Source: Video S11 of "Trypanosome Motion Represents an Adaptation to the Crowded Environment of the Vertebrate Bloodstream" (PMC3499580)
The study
The authors use high-speed microscopy, media of different viscosity, micropillar arrays and computer simulation to study how bloodstream-form Trypanosoma brucei brucei (wild-type strain 427) swim. The single flagellum emerges from a pocket near the posterior end, runs attached along the cell body, and is free at the anterior end.

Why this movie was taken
It examines one cell among regularly arranged, inert PDMS pillars (the round objects; 4 µm spacing, about 20 µm high). The images look like unlabelled transmitted light; the mode and frame rate are not stated for this movie. It plays in real time, then in slow motion with flagellar waves and the position of the cell's posterior end traced and annotated. A final rotated 3D overview draws the numbered waves ("Wave") and posterior-end movements ("Move") along the time axis, from bottom left to top right; the meaning of yellow and blue is not stated. A clock in ms is printed on the filmed part; there is no scale bar in the frames supplied. The heading on screen is the authors' interpretation.

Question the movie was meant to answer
In which direction does the cell travel between the pillars, in which direction do waves run along its flagellum, and how do the two relate in time?

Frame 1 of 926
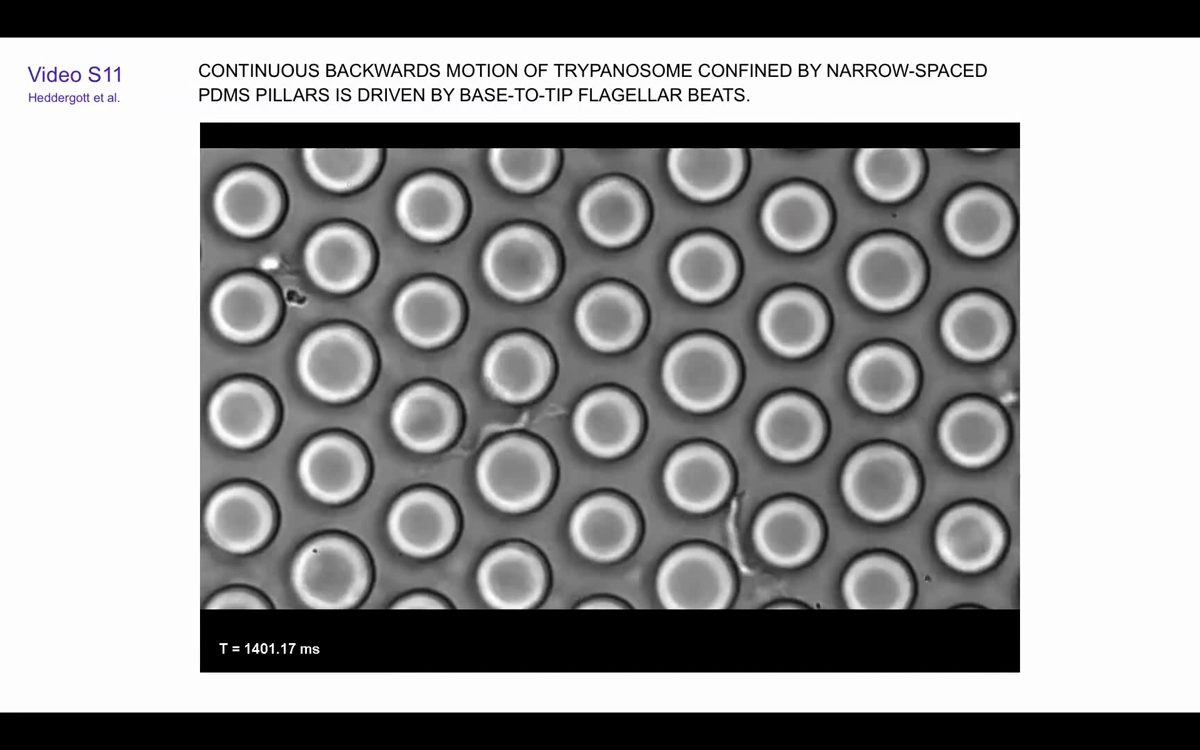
Bloodstream-form *Trypanosoma brucei* are slender, flexible cells, each driven by one flagellum whose dynein-powered axoneme, braced by a paraflagellar rod, is attached along most of the body. Because the flagellum is tied to an elastic, microtubule-lined cell body, each bending wave deforms the whole cell. From other work, the usual waves run from the free anterior tip back toward the base near the posterior end, pushing the cell forward, flagellar tip first. Base-to-tip waves also occur, often linked to reorientation in open fluid. At this scale viscosity erases inertia, so the cell moves only while it is bending, and thrust should oppose the direction of wave travel.

The inert pillars give the flagellum and body solid surfaces to push against, a bit as crowded blood cells or tissue might. The experiment asks whether a cell confined here can travel steadily posterior-first, and whether its waves then start at the base.

At present, at least two elongated cells appear to occupy the gaps: one curves around a pillar with thin, faint extensions at both ends, and another lies nearly straight alongside one. The pillars probably help shape these bends. A single frame cannot securely identify the posterior end, the wave direction or the swimming direction, so the heading's claim remains to be tested.

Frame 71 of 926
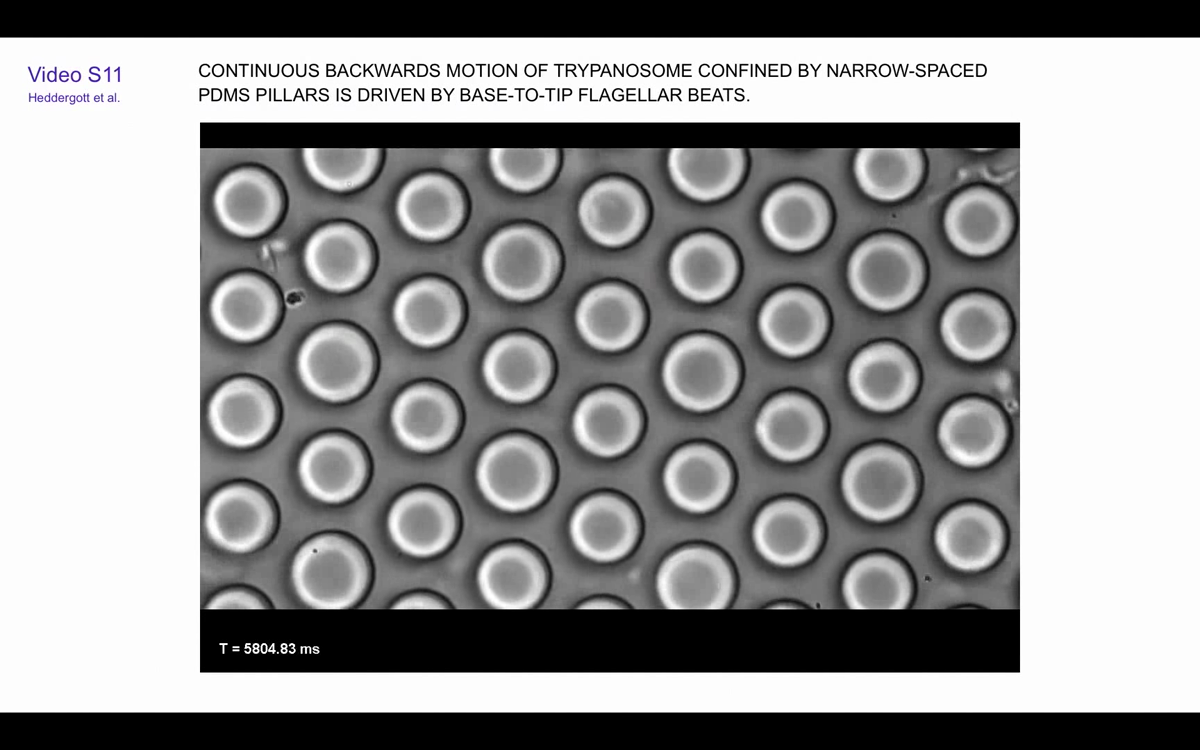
One trypanosome is now swimming persistently through the array. The cell first seen curved around a central pillar threads diagonally from gap to gap, covering about five pillar spacings in 4.4 s, roughly one body length per second, and reaches the far corner with no sustained reversal. Its pace is uneven: about 0.8 spacings per second over the first 1.6 s, then roughly 1.5 per second, with a brief hesitation just after the 4 s mark. Its body takes a different bend in each gap, as expected if flagellar waves keep flexing it while the pillars steer it and give it something to push against. Bulk flow is an unlikely cause, because a cell beside the dark debris and one at the opposite edge keep changing shape but stay in place. The debris may be tethering the first.

The nearly straight cell fades out, probably by moving out of focus along the 20 µm pillars.

Sustained travel is therefore supported, but its polarity is not: the posterior end cannot be identified here. Views 0.1 s or more apart are too sparse to follow waves, which in other work beat many times per second.

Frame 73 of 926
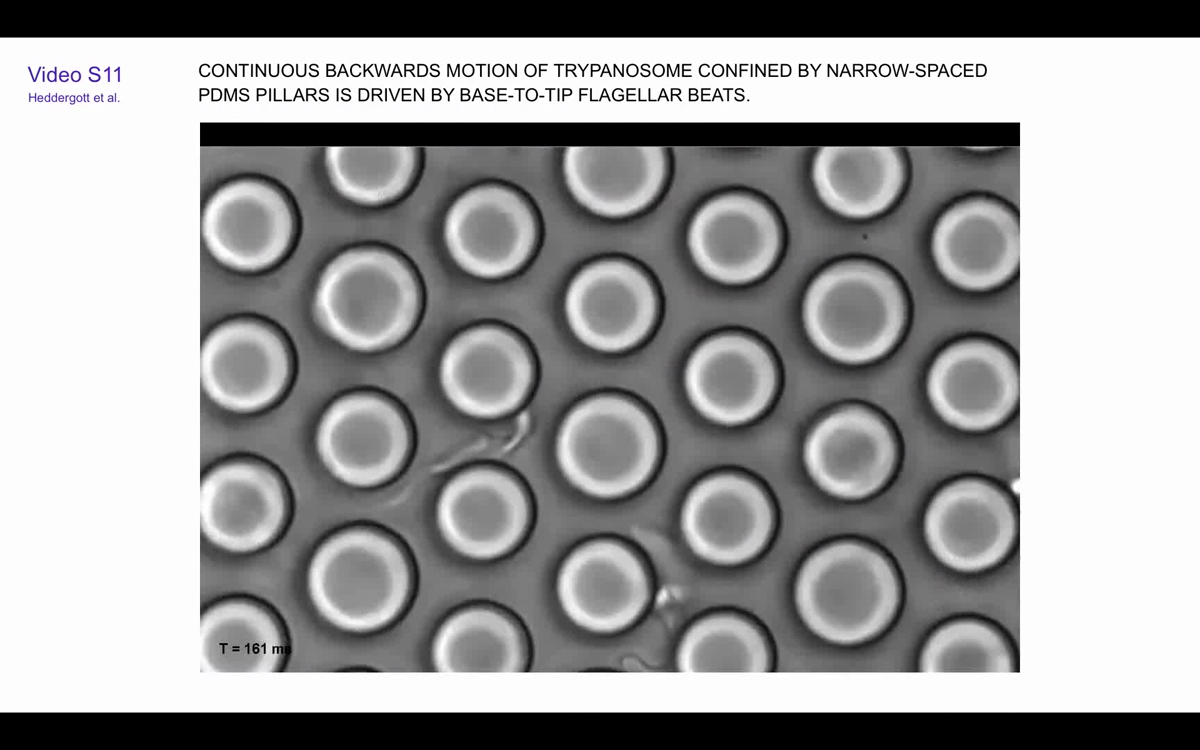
The trypanosome has not swum back. The clock has reset to 161 ms and the same pillars are shown magnified, so this is an edit to an early moment in the journey, and nothing here measures movement since the last note.

The cell between the central pillars is probably the swimmer seen earlier. Its body hooks sharply beneath one pillar at one end and stretches through the gap as a straighter portion that thins into a faint extension. Only parts of it are sharp, probably because the bent cell also twists through the depth of the array.

If this is that swimmer, the hooked end faces the corner it later reached and the thin extension trails. A trailing free flagellum would fit posterior-first travel, but an out-of-focus body end could look equally thin.

A second cell flexes around a lower pillar, with several portions at different depths. Wave direction is still untested: that needs one bend followed along the flagellum in successive frames.

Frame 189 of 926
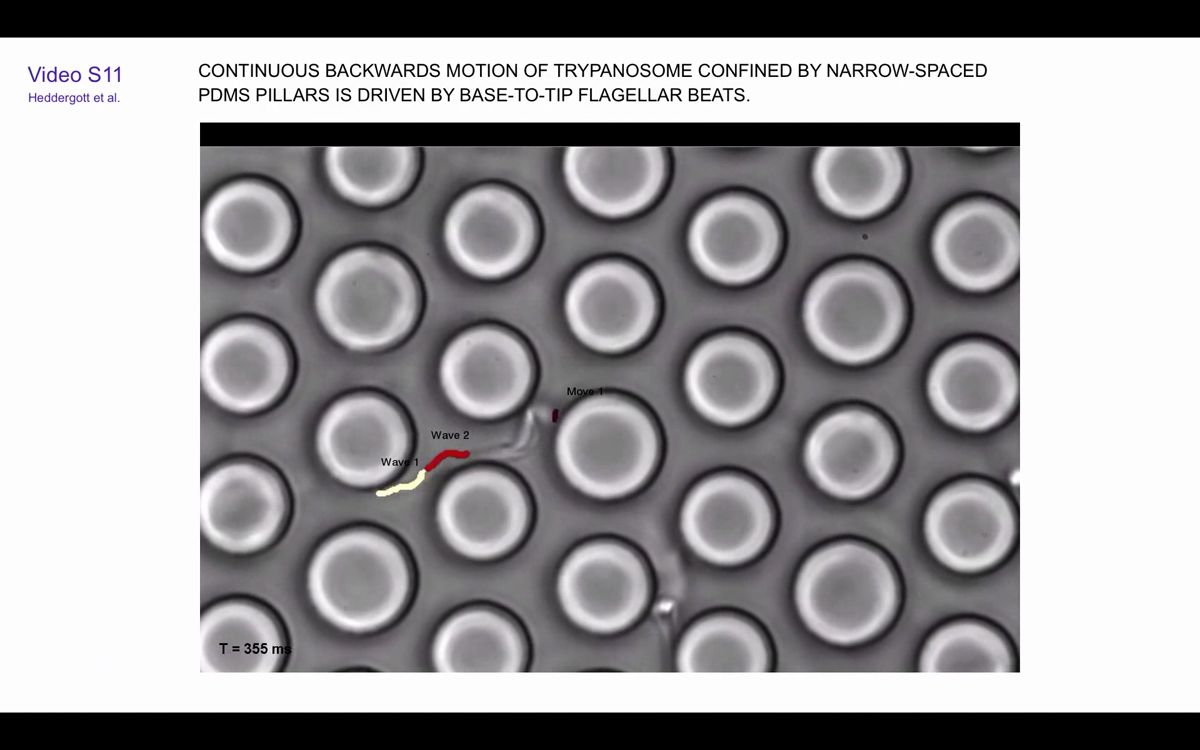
The trypanosome sends a bend backward along its trailing part while its leading end edges forward, the first direct evidence on wave direction. The authors' trace puts Wave 1 in the gap behind the hooked end at 287 ms. By 355 ms it has moved about a quarter of a pillar spacing toward the thin extension, and Wave 2 follows nearer the hook.

The hooked end barely advances for most of the interval, then pokes into the next gap, where Move 1 marks the posterior end. If that assignment is right, the waves run base-to-tip and the cell goes posterior-first, as expected when thrust opposes wave travel. This strengthens the earlier reading of the extension as the free flagellum.

Probably the bend presses on fluid and neighbouring pillars, and the elastic body transmits the push forward. One wave before one move cannot establish coupling, and Wave 1 is first traced well behind the hook, so its origin at the base remains unseen. The second cell flexes without leaving its pillar, again arguing against bulk flow.

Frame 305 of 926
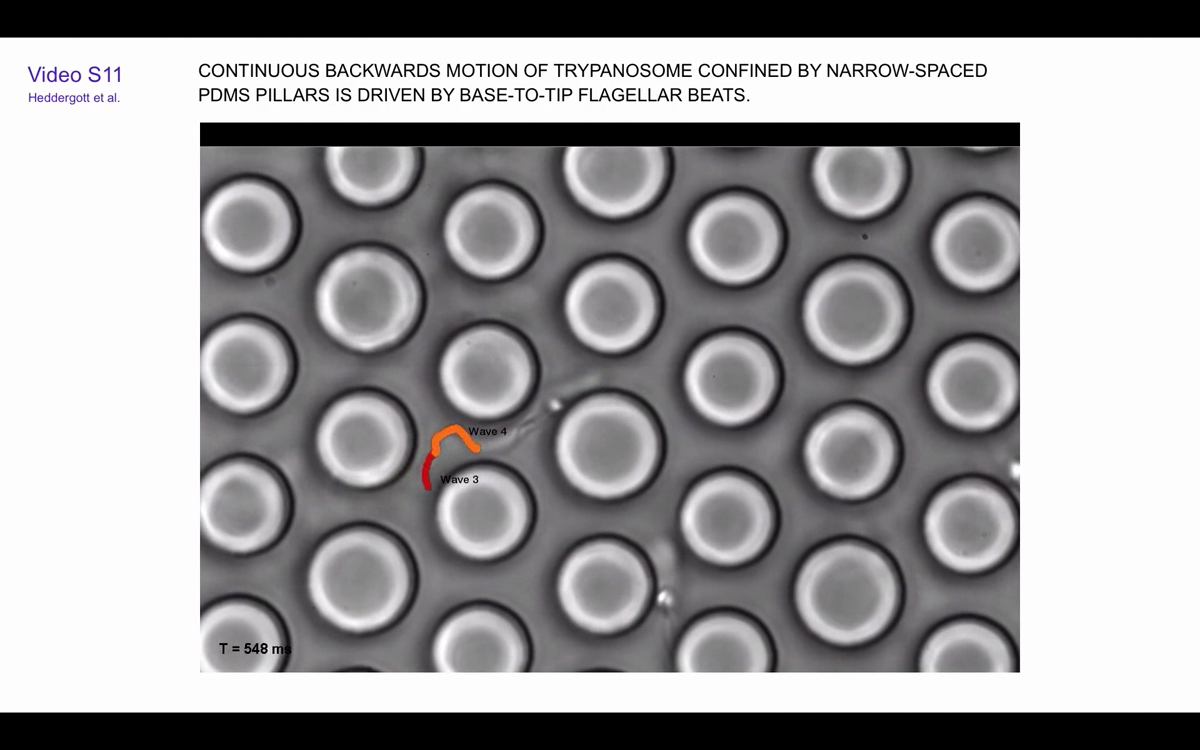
The trypanosome now repeats the cycle, and each bend runs the same way. Wave 1 shortens to the trailing tip and is gone by 451 ms, Wave 2 follows and is gone by 548 ms, and Wave 3 has taken over the tip while Wave 4 occupies the gap ahead. New bends appear roughly every 100 ms, near ten per second. At 484 ms the trailing part curls into an almost closed loop, showing how flexible the anterior end is.

The leading end advances in short steps, Moves 1 to 3, while the trailing tip is drawn up: both shift about 0.4 of a pillar spacing. The sharp leading bend stays lodged between two pillars, then partly straightens by 548 ms as the posterior end reaches onward, so the cell probably slides past the pillars rather than being held by them.

About one move per wave strengthens the case for coupling, but the marks are the authors' own, and bends are still first traced mid-cell, leaving their start at the base unproven.

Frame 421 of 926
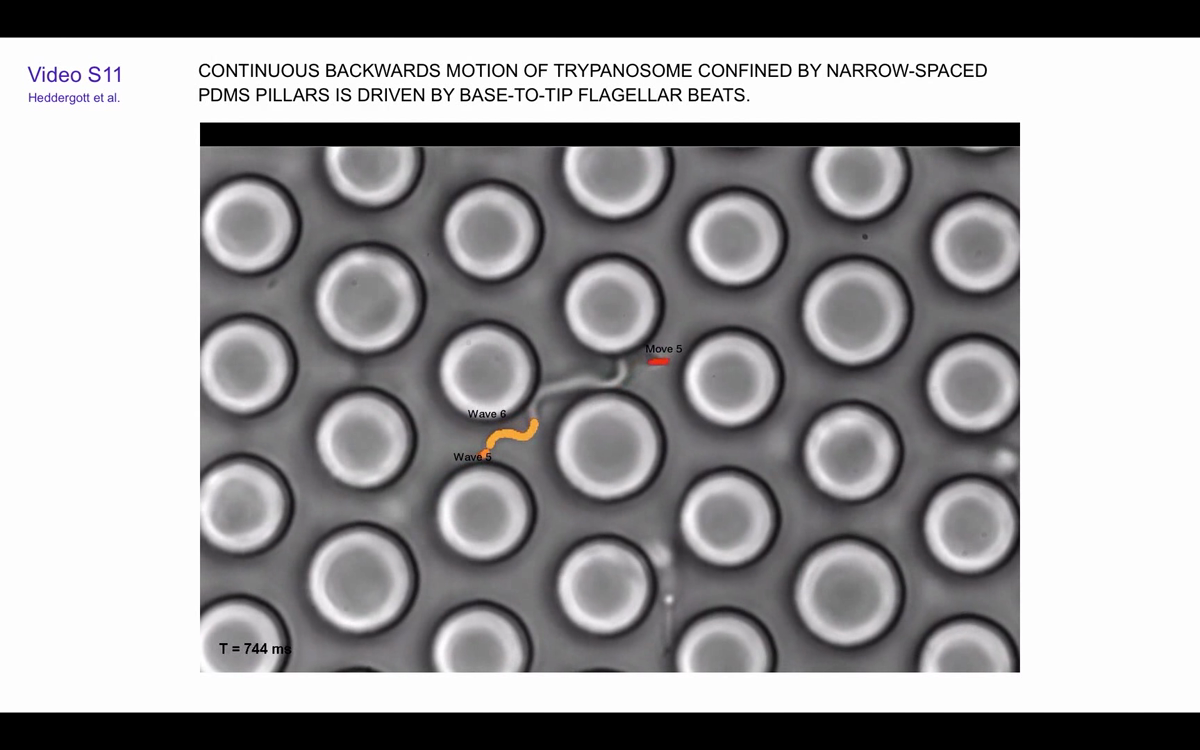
The trypanosome keeps sending bends toward its trailing tip, but these are converted into forward travel unevenly. Wave 4 runs off the tip by 677 ms, and Wave 5 has shrunk to a remnant there by 744 ms as Wave 6 fills the section behind it. The rhythm is irregular: Wave 5 is first traced about 40 ms after Wave 4, Wave 6 about 120 ms after that. The leading end hardly advances until about 650 ms, then reaches into the next gap during Moves 4 and 5. The trailing tip is drawn up over the same period, ending about half a pillar spacing farther on.

Continued beating during the pause suggests that the motor does not stop. Probably the flexible body first takes up the push by bending against pillars and fluid, then straightens or slips past them. Wave and move counts still keep pace, but each move now begins about 130–165 ms after its wave is first traced, longer than for the first three pairs, which argues against each wave giving an immediate, equal step. Part of the leading end is out of focus, so its stillness could be partly vertical motion, and the traces still begin mid-cell.

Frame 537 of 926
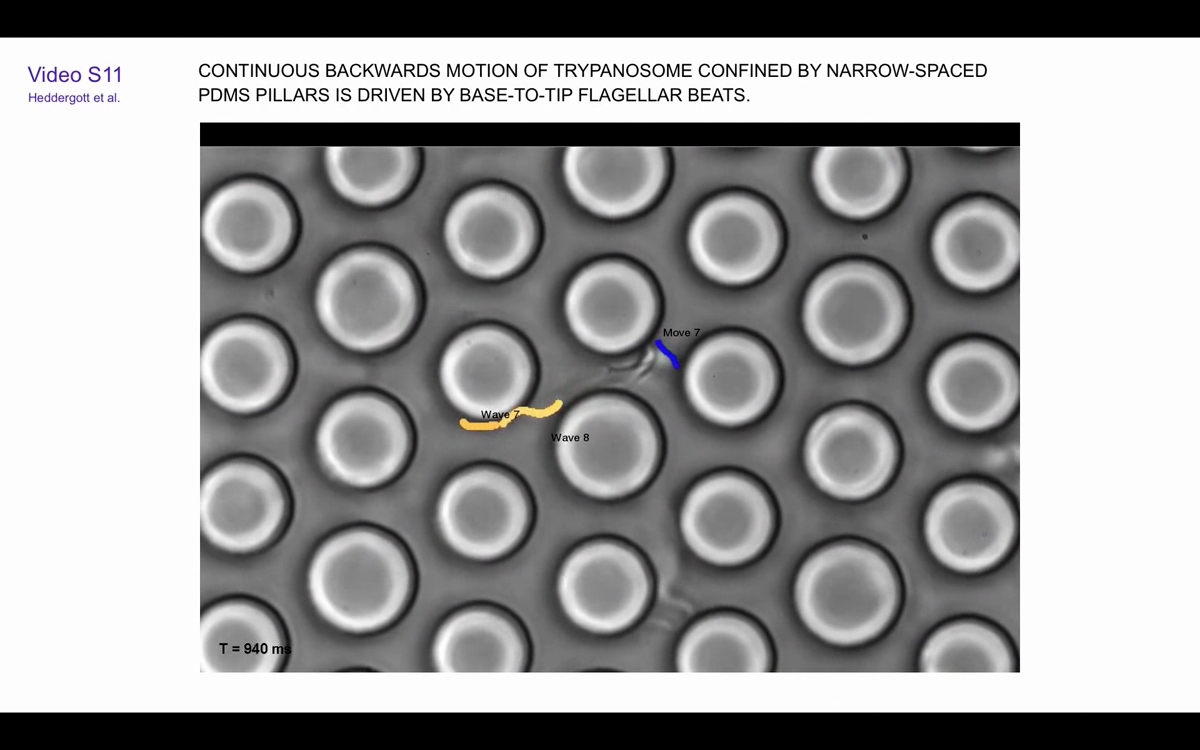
The trypanosome's beat continues base-to-tip in the authors' trace, but its posterior end swings across the gap and back instead of travelling. Wave 7 is first traced at about 765 ms, as Wave 5 leaves the tip, and Wave 8 at about 844 ms, as Wave 6 leaves it; no further bend is marked by 940 ms.

Between 779 and 811 ms the leading hook, long bent against a pillar, opens out. The posterior end, which Move 5 had just carried to the pillar ahead, swings sideways to the pillar beside it: that is Move 6, about a quarter of a pillar spacing long. It rests there until about 890 ms, then Move 7 carries it back across the gap, so the two nearly cancel and add no forward progress. The trailing tip curls and straightens without being drawn up.

Probably the elastic body releases stored bend as the hook opens, while neighbouring pillars limit how much thrust becomes translation. One move per wave persists, but matching counts do not mean equal forward steps. The leading portion is blurred, so twisting or vertical motion could contribute, and wave origin at the base remains unseen.

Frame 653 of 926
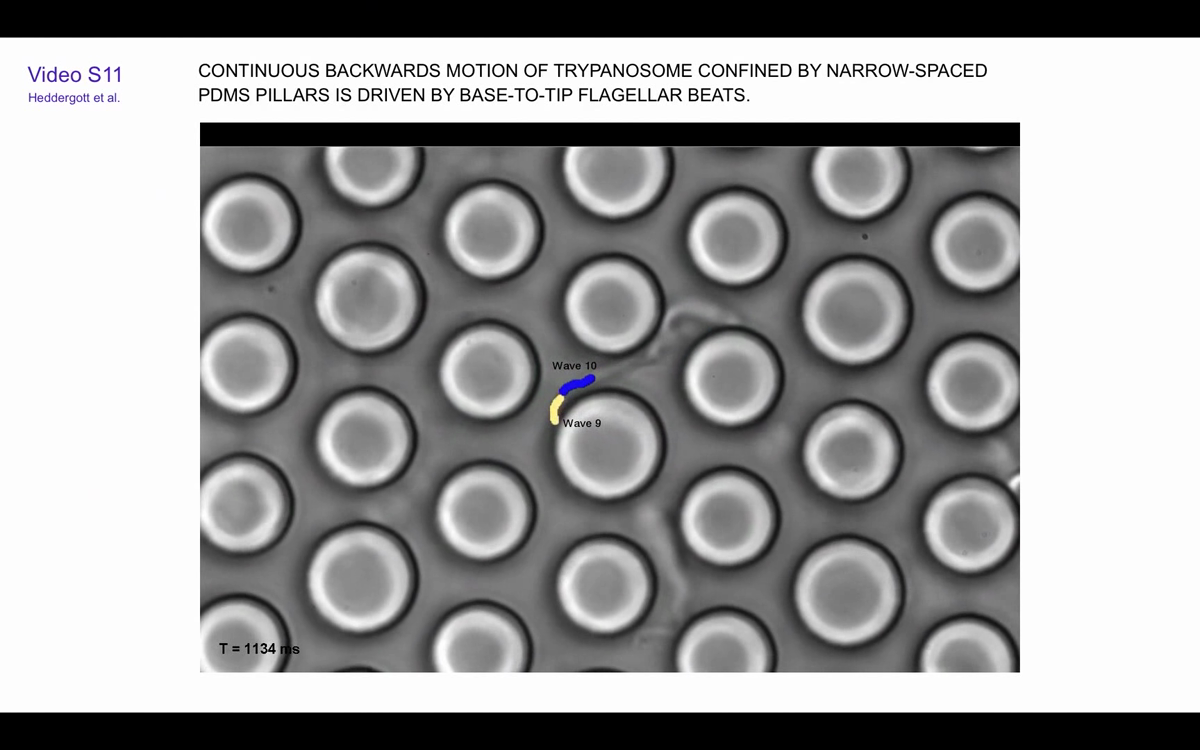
The trypanosome turns last interval's reorientation into real posterior-first travel. During Moves 8 and 9 its leading end first slides along the face of the pillar ahead, then bends over it into the next gap, so the obstacle probably steers it. Leading end and trailing tip each shift about 0.6 of a pillar spacing in 194 ms, the fastest progress yet in slow motion, although the tip is mostly drawn up by 1067 ms.

Bends still run toward that tip, but no faster: Wave 9 is first traced at about 990 ms, nearly 150 ms after Wave 8 and the longest interval so far, and Wave 10 about 95 ms later. Wave 7 is gone by 1005 ms, Wave 8 by 1101 ms, and Wave 9 is now a remnant ahead of Wave 10. With fewer beats giving more travel, the open path, rather than a faster motor, probably sets the step. Wave 9 arches widely across the gap at 1005–1037 ms, which may also increase its push on fluid and pillars. Move 8 starts about 115 ms after its wave is first traced, but Move 9 only about 35 ms after Wave 9, while that bend is still mid-cell, so the lag is not fixed. The bends' start at the base remains unseen.

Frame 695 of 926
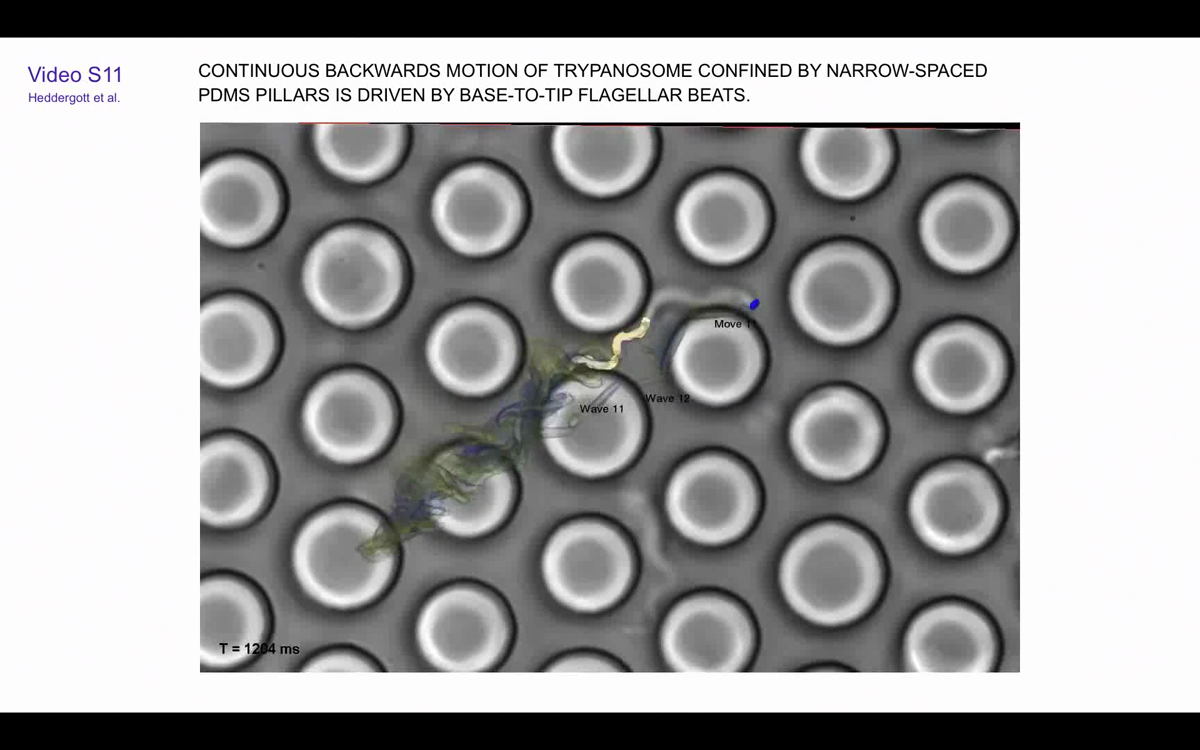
The trypanosome keeps sending bends toward its trailing tip, and the last two come in quick succession. In the authors' trace, Wave 9 leaves the tip by 1168 ms and Wave 10 by 1195 ms, while Waves 11 and 12 appear nearer the leading end at about the same times, some 80 and then under 30 ms after their predecessors. Earlier intervals ranged from about 40 to 150 ms, so this continues an uneven rhythm and does not show a faster motor. A new bend is again first traced just as the one two ahead runs off the tip: either the flagellum carries about two bends at once, or the authors divided it that way.

Between pillars, the trailing tip slides about 0.4 of a spacing around one pillar's face, while the posterior end advances only about 0.2 through Moves 10 and 11. The body therefore gathers into tighter bends, probably storing elastic bending that can later straighten and push the posterior end onward.

The overlay fading in behind the cell is its past waves stacked in time; the pillars' apparent shift as the view starts tilting is not cell-driven. Wave origin at the base remains unseen.

